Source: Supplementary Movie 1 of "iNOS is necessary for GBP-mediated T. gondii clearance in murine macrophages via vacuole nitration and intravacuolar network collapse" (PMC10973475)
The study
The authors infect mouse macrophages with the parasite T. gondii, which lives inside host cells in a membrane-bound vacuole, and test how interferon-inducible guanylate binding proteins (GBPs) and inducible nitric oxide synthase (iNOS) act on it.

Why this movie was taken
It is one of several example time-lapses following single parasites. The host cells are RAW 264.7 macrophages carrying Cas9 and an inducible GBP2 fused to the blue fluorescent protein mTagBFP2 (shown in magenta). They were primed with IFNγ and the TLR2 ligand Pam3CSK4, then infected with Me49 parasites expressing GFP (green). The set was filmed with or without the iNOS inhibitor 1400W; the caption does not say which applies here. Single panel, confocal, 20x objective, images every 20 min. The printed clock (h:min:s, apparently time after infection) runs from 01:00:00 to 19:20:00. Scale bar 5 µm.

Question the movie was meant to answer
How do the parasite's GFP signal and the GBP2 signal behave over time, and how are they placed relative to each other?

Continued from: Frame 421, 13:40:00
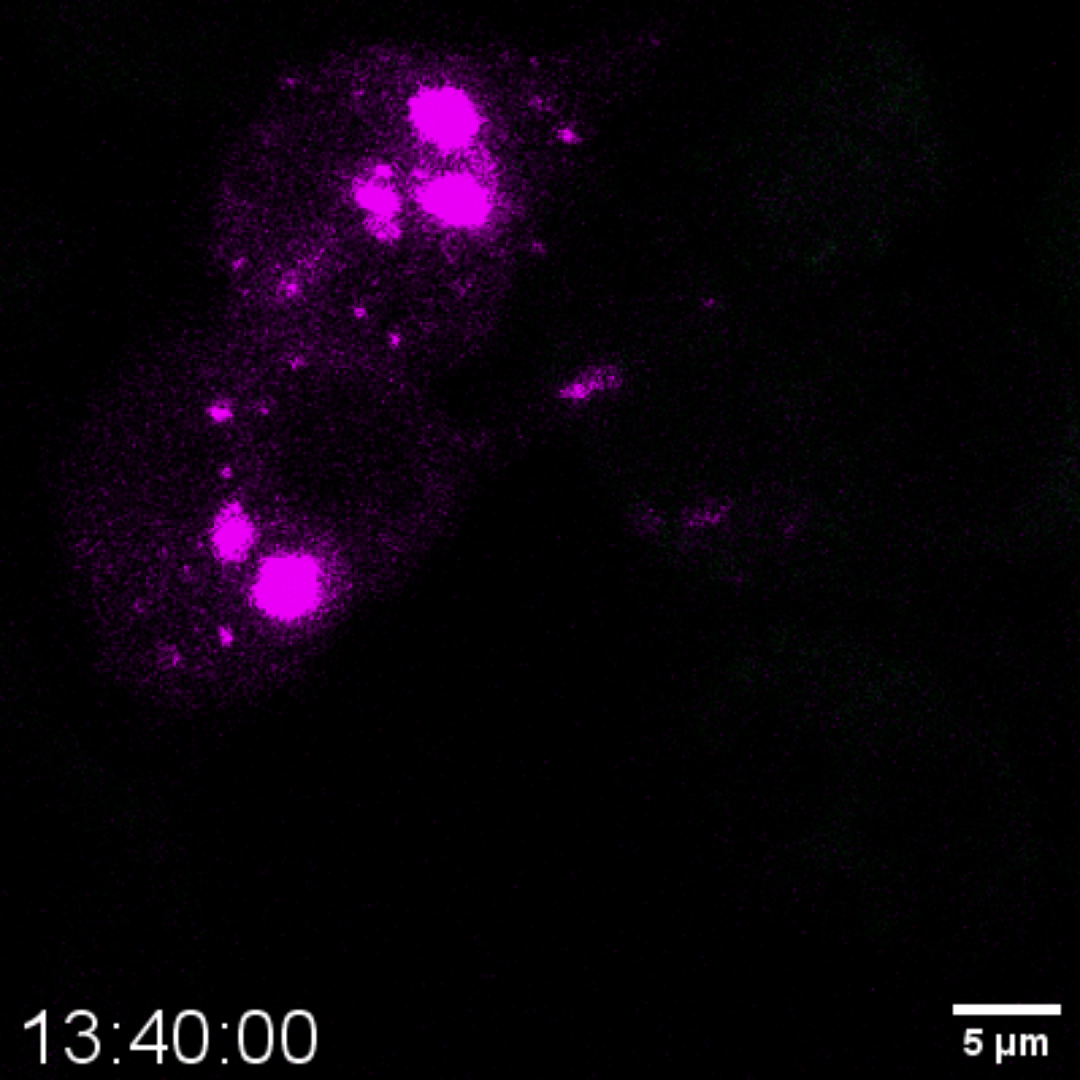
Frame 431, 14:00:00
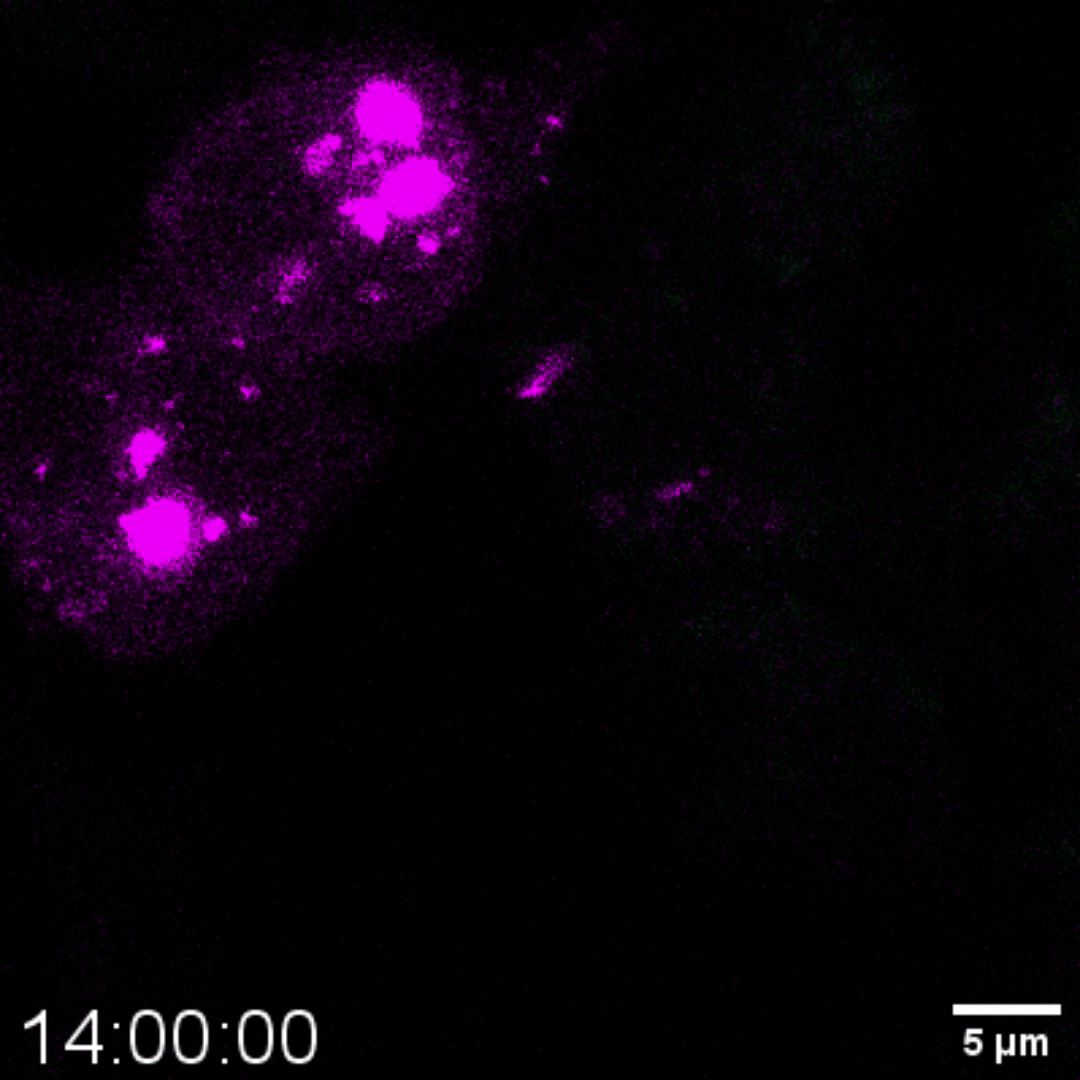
The two macrophages stay in contact, but the lower one now slides sideways along its neighbour. The isolated rod, the faint patch and the far hazy cells all shift about 1.5 to 2 µm the same way, so drift of the field probably explains much of the upper cell's displacement. The lower cell and its GBP2 bodies go farther, about 4 to 6 µm, which points to real migration. The upper cell's brighter haze now ends in a clearer rounded edge against the dimmer lower cell, strengthening apposition over fusion and weakening my 13:40 idea that the lower cell follows its neighbour.

In the upper cell, the lobed cluster appears to come apart: one irregular portion now abuts a large body while a dimmer one lies separately, consistent with loose association.

The presumed corpse's GBP2 keeps its size and compact form ten hours after GFP loss, so clearance is still not evident. The rod has turned but stays open, and no GFP-positive parasite is visible.

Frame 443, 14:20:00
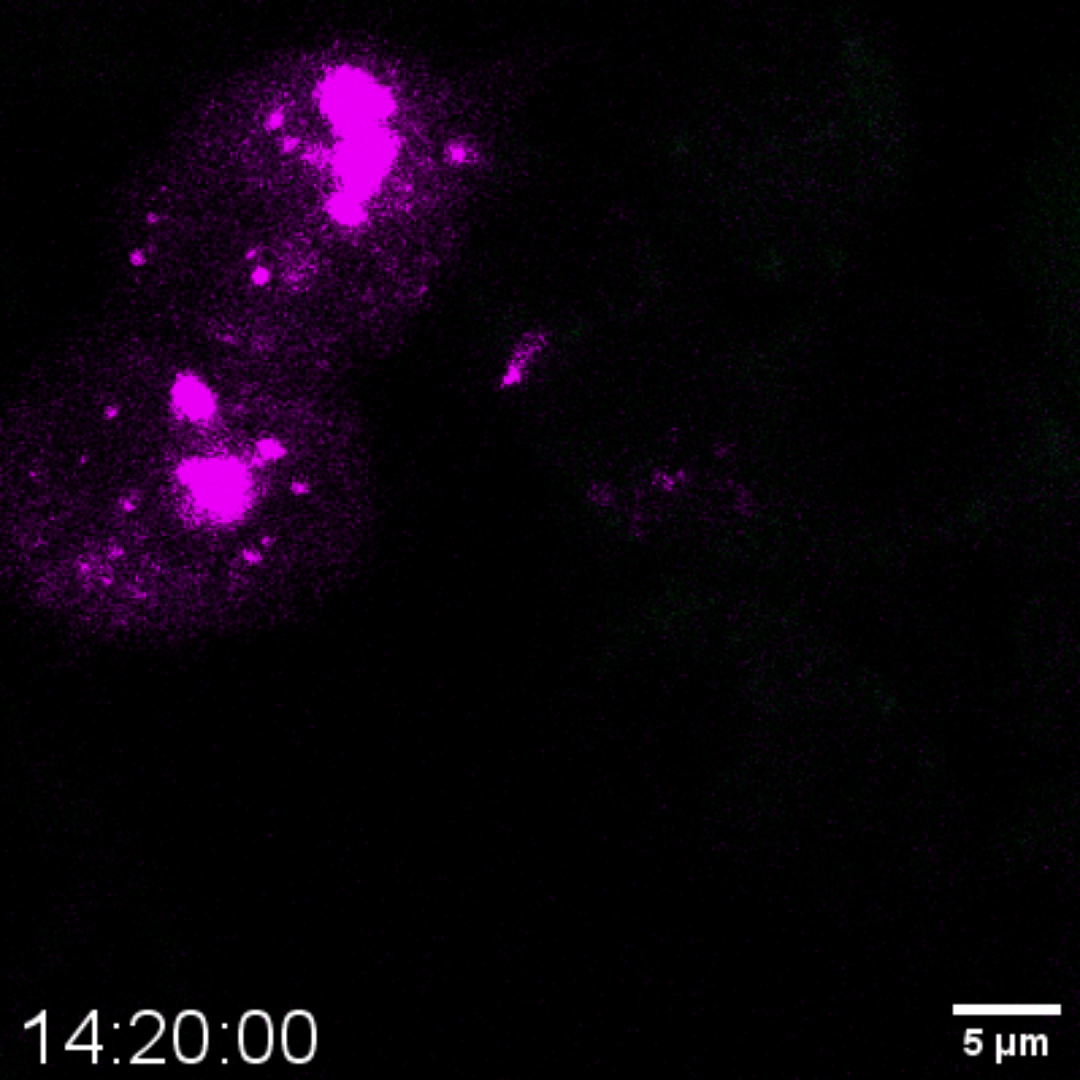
The lower macrophage is drawing its old GBP2 cargo inward while its outer side rounds out. The presumed corpse's body and its smaller companion both travel about 3.5 µm toward the contact with the upper cell, while the isolated rod and faint patch drift only about 1 µm, and partly the opposite way. Active reshaping or internal transport therefore probably moves them. A second small body swings partly around the corpse, so it is at most loosely attached. The corpse's GBP2 looks more wedge-shaped and fuzzier at its edge but no smaller more than ten hours after GFP loss. That may be tilt or focus, and is not yet evidence of clearance.

In the upper macrophage, the two large bodies meet again and, with the irregular fragment now a rounded lobe at one end, form a column about 7.5 µm long. A waist remains between them and they have parted before, so contact is likelier than fusion.

The two cells remain apposed. The rod stays open, and no GFP-positive parasite is visible.

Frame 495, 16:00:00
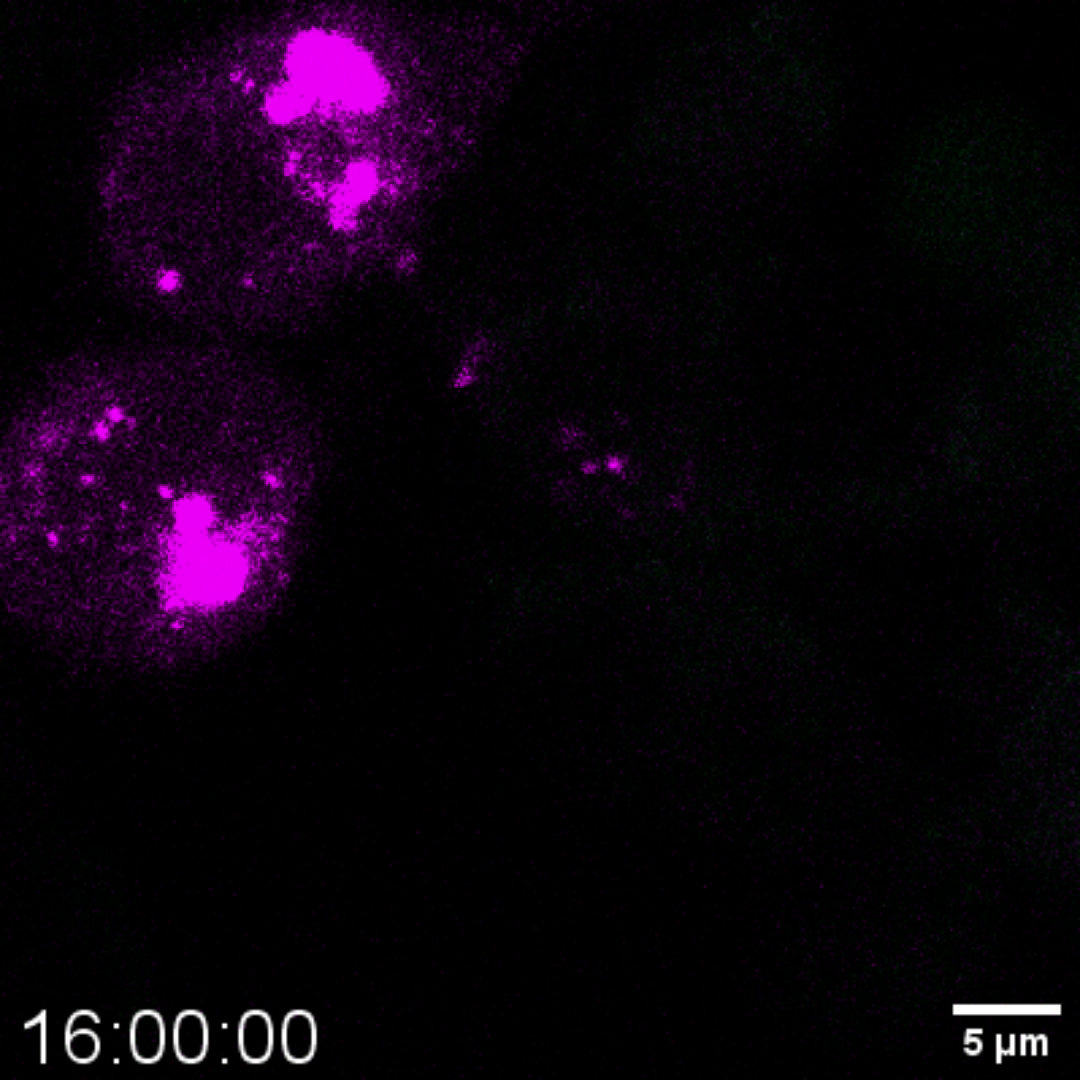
The two macrophages peel apart, settling that they had been apposed rather than fused. Their contact narrows from 15:00, and by 15:40 a thin dark gap divides two rounded outlines, each keeping its own GBP2 haze and bodies.

In the lower cell, the companion docks on the presumed corpse's body at 14:40, blends into it by 15:00 and shows again as a lobe at 15:40, so it has probably attached or overlapped without fully merging. The compound mass moves away from the contact, beyond what drift explains. Twelve hours after GFP loss it shows no shrinkage, suggesting a very stable GBP2 assembly or slow clearance.

In the upper cell, the two large bodies have probably stayed together since 14:40 and lost their waist, so fusion, doubtful earlier, is now possible, though tight overlap could look the same. A smaller body joins their side; the third detaches and loosens.

The rod dims, perhaps by tilting out of focus. No distinct parasite is visible; faint haze in the GFP channel far from these cells is too weak to interpret.

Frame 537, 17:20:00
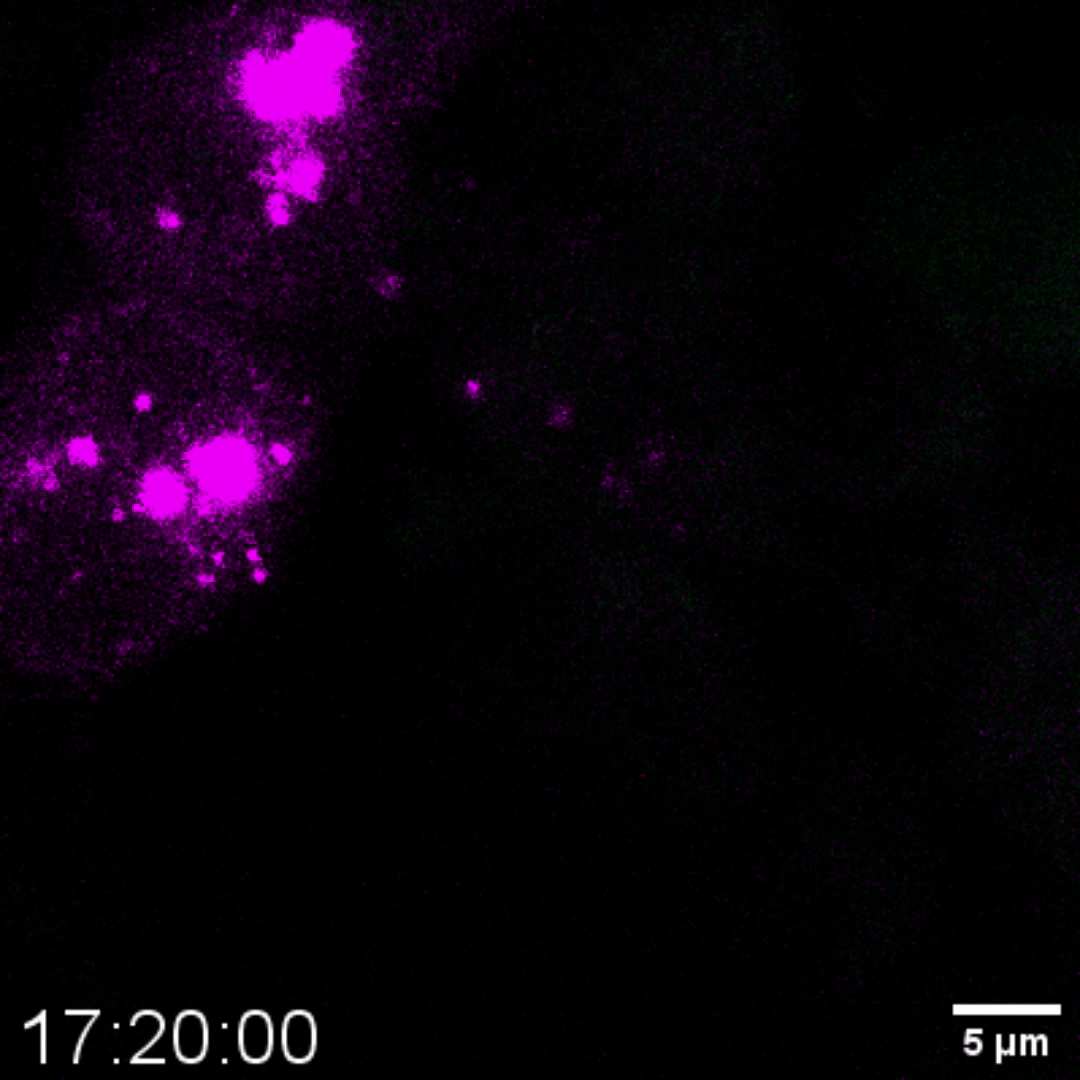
The lower macrophage separates its two main GBP2 bodies again, so the companion had docked on the presumed corpse without fusing. The joint narrows by 16:40, and by 17:20 two rounded bodies, about 3 and 2 µm wide, lie side by side. From 16:40 the corpse's body moves about 4 µm toward the neighbouring cell while its own cell's outline shifts little, so internal transport probably drives it. It shows no shrinkage more than 13 hours after GFP loss. Scattered puncta at 17:00 give way to fewer, larger bodies by 17:20, perhaps by clustering.

In the upper macrophage, the large mass stays together but regains a notch, weakening the case for complete fusion. The two small bodies beside it at 16:20 may have joined it by 16:40. The loose third assembly splits, then regathers near the mass.

The macrophages' hazes nearly meet again, probably renewed contact. The rod is reduced to a faint punctum, through tilt, focus or disassembly. No distinct GFP-positive parasite is visible.

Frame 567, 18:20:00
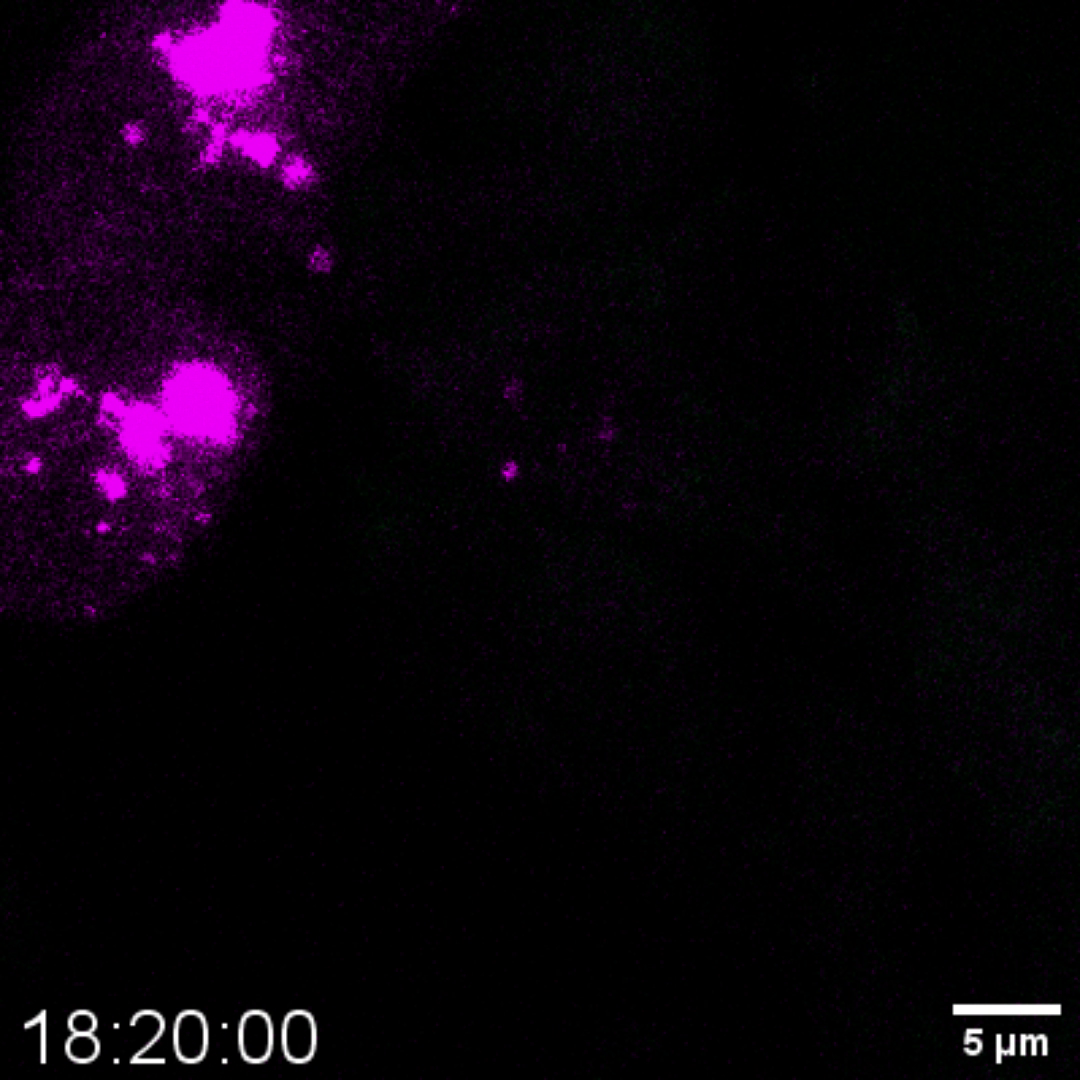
The two macrophages have re-formed broad contact, and their GBP2 assemblies keep sticking together and loosening. Their hazes now run together across most of the junction, leaving only a notch. After the earlier separation, this is renewed apposition rather than fusion. Both cells and their large bodies shift about 3 to 3.5 µm the same way. Faint puncta in the neighbouring, unseen cell move about 2.5 µm similarly, so field drift probably explains most of it.

In the lower cell, the companion docks on the presumed corpse's body again by 17:40 and stays attached, but a waist persists, fitting adhesion without full mixing. A nearby punctum may have added the companion's new side lobe. The corpse's body remains at least 3 µm wide more than 14 hours after GFP loss, so clearance is still not evident.

In the upper cell, the large mass keeps its notch while the loose third assembly spreads into a chain.

The rod's last punctum fades, through defocus or disassembly. No distinct GFP-positive parasite is visible.

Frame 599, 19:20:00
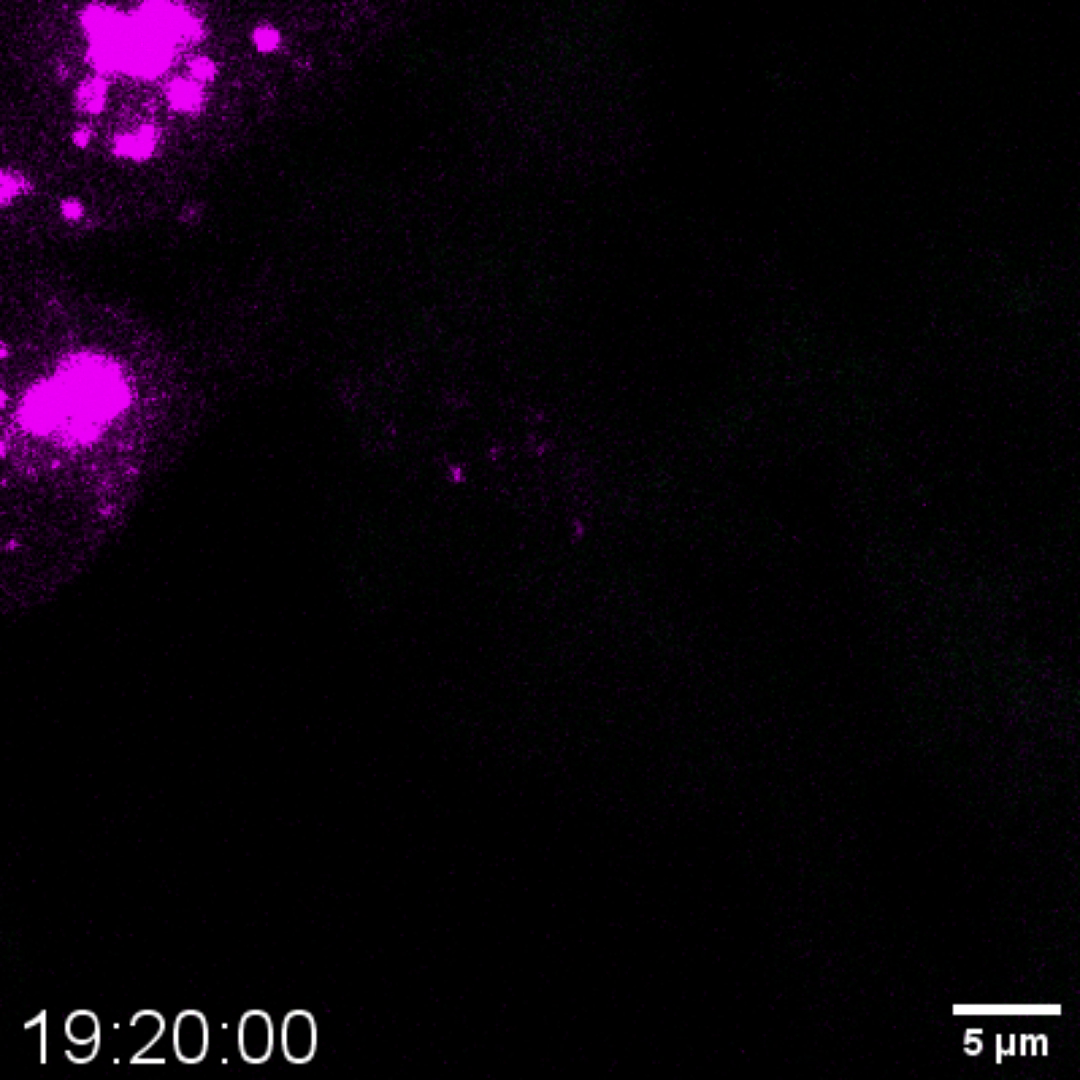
The lower macrophage packs the presumed corpse's GBP2 body and its companion into one tighter mass. A waist still divides them at 18:40 but is largely lost by 19:00, and the joined length falls from about 7 to 5 µm. Since they have blended and parted before, closer docking or overlap is likelier than proven fusion; saturated signal could also hide a seam.

In the upper cell, the loose chain breaks into rounder bodies gathered beneath the large mass, again showing weak association. The cells' contact loosens as a dark gap reopens. Puncta in the unseen neighbour drift about 2.5 µm, while the large GBP2 masses move 4 to 4.5 µm, so migration or internal transport probably adds to drift.

No distinct GFP-positive parasite remains in view. The clearest sequence is therefore GBP2 coating, GFP loss at least 80 minutes after the closed ring was first seen, then a compact GBP2 body apparently persisting for over 15 hours. That persistence alone does not prove a corpse inside, since a collapsed coat could also last. The second GFP loss came in a host with almost no reporter, so it cannot show whether untagged GBPs acted there.

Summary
IFNγ-primed macrophages can mark a *Toxoplasma* vacuole with GBPs, which in earlier work helped disrupt the vacuole and its parasite (PMC4786432). At 01:00 the clearest parasite is single and uncoated, while GBP2 sits in macrophages as cytosolic haze and puncta. A parasite at the field edge already carries a GBP2 crescent at 01:20, but leaves the view. By 02:20 a GBP2 ring closes around another vacuole. That parasite keeps its GFP, rounds up at 03:40 and loses GFP by 04:00, when the authors mark it "Killed"; the GBP2 body contracts by about a quarter. Weaker coats appear on other parasites from 02:40 to 03:40, with unknown fates. By 04:40 a parasite in a host without visible reporter loses its compact GFP as faint GFP fills a cell-sized area, probably after its membranes ruptured. Another remains uncoated and leaves the view by 09:20, probably alive. No clear parasite is seen afterwards. The two macrophages crawl, touch and separate while their GBP2 bodies cluster and loosen. The presumed corpse's GBP2 apparently persists to the last image at 19:40, although tracking was interrupted by defocus around 06:00.

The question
The movie answers this clearly for one parasite, but only partly in general. GBP2 first rings the vacuole (02:20), covers essentially all of the GFP from 02:40 to 03:40, and remains as a smaller solid body once GFP falls to background between 03:40 and 04:00, at least 80 minutes after the closed ring was first seen. Other parasites stay bright then, so bleaching is unlikely. At 20x, overlap cannot prove that GBP2 crossed the vacuole membrane before death. The 04:20 and 04:40 frames show GFP loss without detectable coating, but that host had almost no reporter. In a companion movie, coated parasites keep GFP for most of the recording, divide and egress, so a coat alone does not ensure death. With few examples and unknown 1400W treatment, this movie cannot show that GBP2 caused death or what iNOS contributed.

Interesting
1. The presumed corpse's GBP2 stays compact for over 15 hours after GFP loss. It could be an insoluble assembly or poorly cleared remains. A corpse is not required: in the companion egress movie, a compact GBP2 body stays in the host for about 12 hours after the parasite leaves. I am moderately sure of the persistence, because identities could have been confused. Photobleaching recovery, lysosome markers and a persistent parasite-surface label would test this.

2. The two GFP losses look different. The parasite without a visible coat spilled GFP into what was probably its host's cytosol, and that haze then faded within an hour, perhaps as the host died. The coated parasite lost its GFP within 20 minutes with no detectable spill, and its apparent host stayed active for hours. Confined degradation or quenching could explain that; escape is less likely given the authors' label, but an uncoated oval did appear about 13 µm away at 04:00. I am fairly sure of the contrast, not the causes. Faster z-stacks, a parasite-surface label, a vacuole-membrane reporter, staining for endogenous GBPs and IRGs, and 1400W would help.

3. GBP2 bodies away from any visible parasite become fewer and larger, from scattered puncta at 01:00 to a broad mass at 19:20. Earlier work saw GBP2 vesicle-like structures up to several micrometres wide in uninfected cells (PMC4786432), so infection need not drive this. Continued reporter expression and adhesion could; true fusion is unproven. I am fairly sure of the enlargement, though saturation and focus affect size. Uninfected controls, lower expression, z-stacks and endogenously tagged GBP2 would test for an overexpression artefact.

